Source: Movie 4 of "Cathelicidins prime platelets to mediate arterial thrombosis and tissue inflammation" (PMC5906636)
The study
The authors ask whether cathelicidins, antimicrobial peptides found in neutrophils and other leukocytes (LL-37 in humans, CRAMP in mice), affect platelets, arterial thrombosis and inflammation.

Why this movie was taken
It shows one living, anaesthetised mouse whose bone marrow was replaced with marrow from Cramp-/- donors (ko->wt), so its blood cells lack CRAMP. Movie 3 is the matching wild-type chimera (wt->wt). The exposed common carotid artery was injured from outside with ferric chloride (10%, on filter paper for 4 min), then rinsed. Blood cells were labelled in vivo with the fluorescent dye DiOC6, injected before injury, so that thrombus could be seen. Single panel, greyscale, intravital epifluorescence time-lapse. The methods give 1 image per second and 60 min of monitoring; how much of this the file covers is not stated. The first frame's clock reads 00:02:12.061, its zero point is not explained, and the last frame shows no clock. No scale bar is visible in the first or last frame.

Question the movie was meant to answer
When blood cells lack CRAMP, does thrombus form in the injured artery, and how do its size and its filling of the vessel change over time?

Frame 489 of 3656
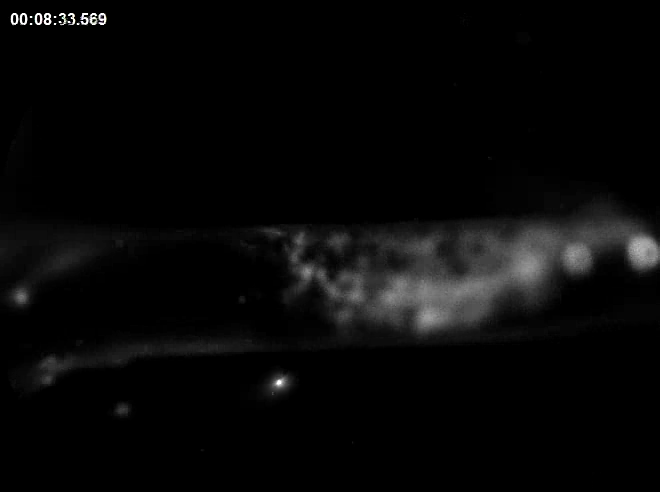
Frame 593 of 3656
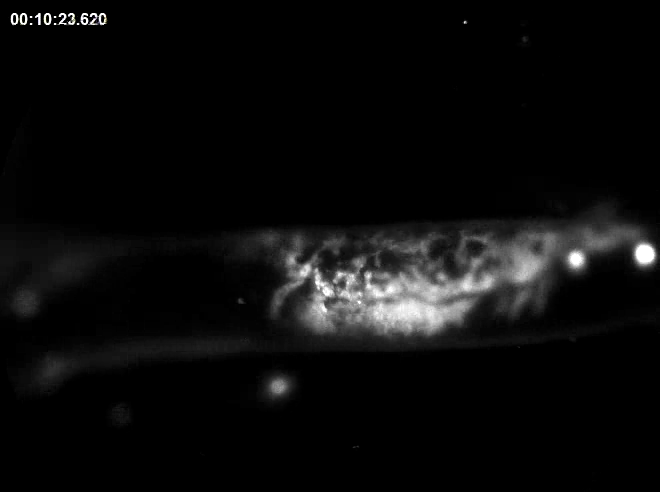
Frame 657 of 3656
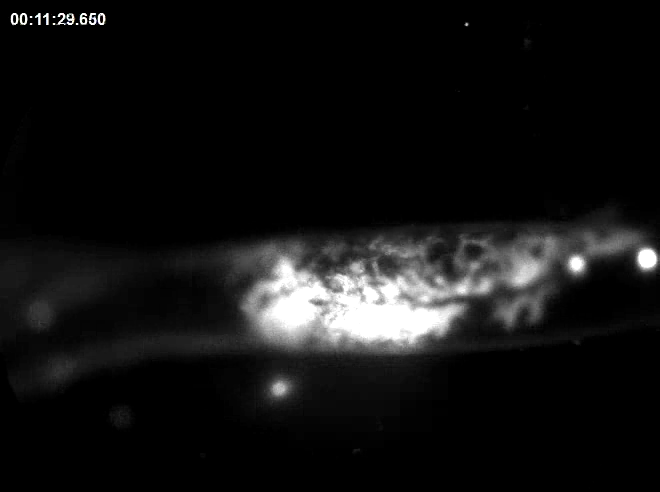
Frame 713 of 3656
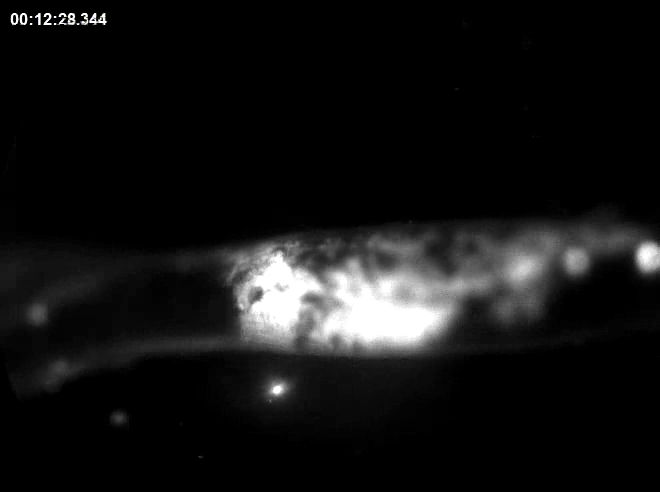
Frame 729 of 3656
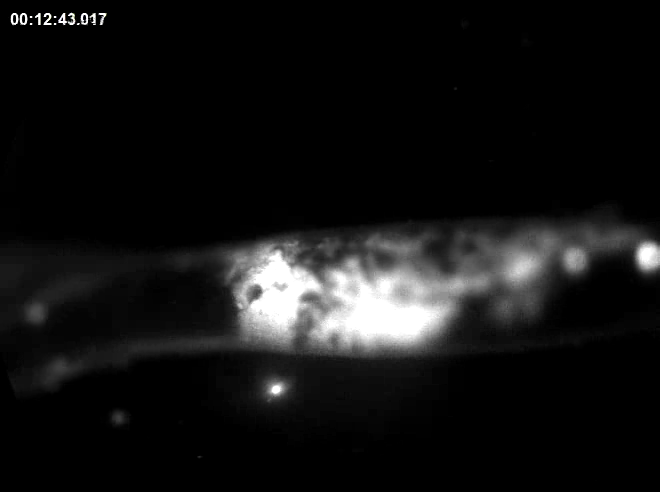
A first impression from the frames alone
The late mound returns to roughly the footprint of the first deposit. Seen: by about 6-7 min (frames 330-430) platelets form a half-moon patch on one wall. The thrombus then adds the lobe, the far-wall part of the core and the branched clump, and nearly spans the artery. After the losses of 19-40 min, the mound at frames 2341-3548 has nearly the same length along the wall and a similar half-moon outline as the early patch. Inference: platelets bound early, on exposed matrix with strong thrombin exposure, may form the durable part, while most later platelets were only reversibly held. The notes describe growth and shrinkage but not this return. The late layer outside the seam means the match cannot be exact.

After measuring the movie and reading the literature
Clot regains early outline, not early contents
In the two mouse arteries filmed, the clot grew, broke up and settled back to roughly its first outline; its wall-side pattern dated from the first minutes, but its brighter inner-facing half did not.

What cannot be tested comes first. One dye labels all blood cells, so platelet age is unknown, and no movie shows thrombin, fibrin, injury edge or flow. Outline tests are also weak: an equal-area growth frame fits the late mound as well as the early patch does, and in wild type a mirrored mound fits nearly as well as the true one.

With that said, the return is there. The clot begins as a speckled half-moon on one wall, nearly spans the artery, breaks up, regrows once and then rests as a half-moon for about twenty minutes. The late outline overlaps that of 5-7 min at IoU 0.84, with 97% of it inside the early patch, against 0.42 at the plateau and 0.49 at the second peak. Mesh registration gives the same order, but a stricter threshold favours frame 430 over 330. The wild-type chimera shrinks back three times; its troughs agree at 0.81-0.86 and match frames 200-240 at 0.86, earlier frames less well. So 5 of 5 shrinkages in 2 of 2 mice end near an early outline, and CRAMP loss is not needed.

Is the residue the early platelets? Only partly. In the wall-side half the fine pattern of the first minutes persists to the end: 0.89 against a null maximum of 0.46 in the main movie, 0.75 against 0.59 in wild type. The brighter luminal half does not carry it: 0.39 against 0.34, and 0.20 against 0.30. Its final pattern emerges gradually, from about 0.2 at frames 640-1200 to 0.79 at 1700-1800 in the main movie, and dips then recovers across the next regrowth in both. About 65% of the signal in the late mask was added after frame 330, although reference tissue dimmed. Yet only about 18% of everything added after frame 430 survived. Thus most later material was loosely held, as the reader supposed, but a part became durable and forms much of the final mound.

Constant shadows from overlying tissue could imitate the wall-side pattern and are not excluded.

The paper shows 4 and 60 min panels together (Fig. 2a) but neither measures nor discusses the return; Supplementary Figs 2-4 show no time course. Growth, shrinkage and stabilisation at an injury-site core, with some retained later shell, is already in PMC13004377. What is left is a registered comparison in two mice: a modest new case of a known kind.

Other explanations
1. Injury geometry alone sets the outline (about 50% as contributor, compatible with the main explanation). Methods give 1 mm2 paper soaked in 10% FeCl3 on one face. For: half-moon from the start; wild type returns to one edge although its luminal pattern changes. Against: nothing measured.
2. Size matching: any mound passes that size (about 20% as the whole story). For: frame 267 fits equally, wild-type mirror test fails. Against: wall-side fine pattern matches above nulls, and the mound halts there for about 20 min in the main movie.
3. Shear trims the mound to a set height (about 30% as contributor). For: smooth luminal edge, repeated troughs. Flow was not measured.
4. Overlying tissue or iron stain casts a constant mesh (about 15-20%). For: holes persist at every stage. Partly against: pattern is absent at frames 15-50 (0.34 v null 0.45) and appears with platelet accrual, but the early signal is weak; in wild type it is there from frames 1-30 (0.61 v 0.40). No reflected-light image exists to exclude it. If true, persistence of the wall-side layer falls too.
5. Drift, focus or bleaching (under 5%): two registrations agree and thresholds are frame-relative.

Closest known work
Nearest opened: PMC13004377, model of arterial thrombus. It states that non-occlusive thrombi grow, shrink and stabilise in small and large mouse vessels, that the core fills the injury site, and predicts that part of the later-added shell becomes irreversibly activated and stays as residual thrombus; it cites removal of the outer part by flow leaving a fibrin-rich residual core. Same: growth, loss, residue tied to the injury, with late material retained. Different: simulation, no comparison of first and last outline or pattern after near-occlusion and regrowth.
PMC3681659 (opened): stabilised laser-induced thrombi carry a fibrin cap. Same: small stable residue. Different: injury and vessel, no footprint.
PMC2853564 (opened): carotid plaque rupture, fluorescence rises then declines, emboli increase with P2Y12 block. Different: controls shed few platelets, no footprint.
PMC8745592 (not opened; abstract only): core and shell stability.
Stalker 2013 (PMC3591806) and Welsh 2017 (PMC5334252) could not be opened; known only as cited by PMC13004377.
Left as new: only the registered early-versus-late comparison, in two mice.

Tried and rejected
Against my reading: equal-area frame matches as well; wild-type mirror test gives 0.67 v 0.67 and 0.79 v 0.78; 40% threshold drops frame 330 to 0.50; luminal half lacks the early pattern; late signal mostly new. Whole-mesh nulls of at most 0.28 came from a few shifts; denser shifts on smaller boxes raise null maxima to 0.76, so the margin is smaller than I first reported (0.88 v 0.76 at frames 190-260). Tissue registration alone was rejected for the plateau (mesh about 14 px off). Withdrawn: that the early layer makes up the durable mound as a whole.

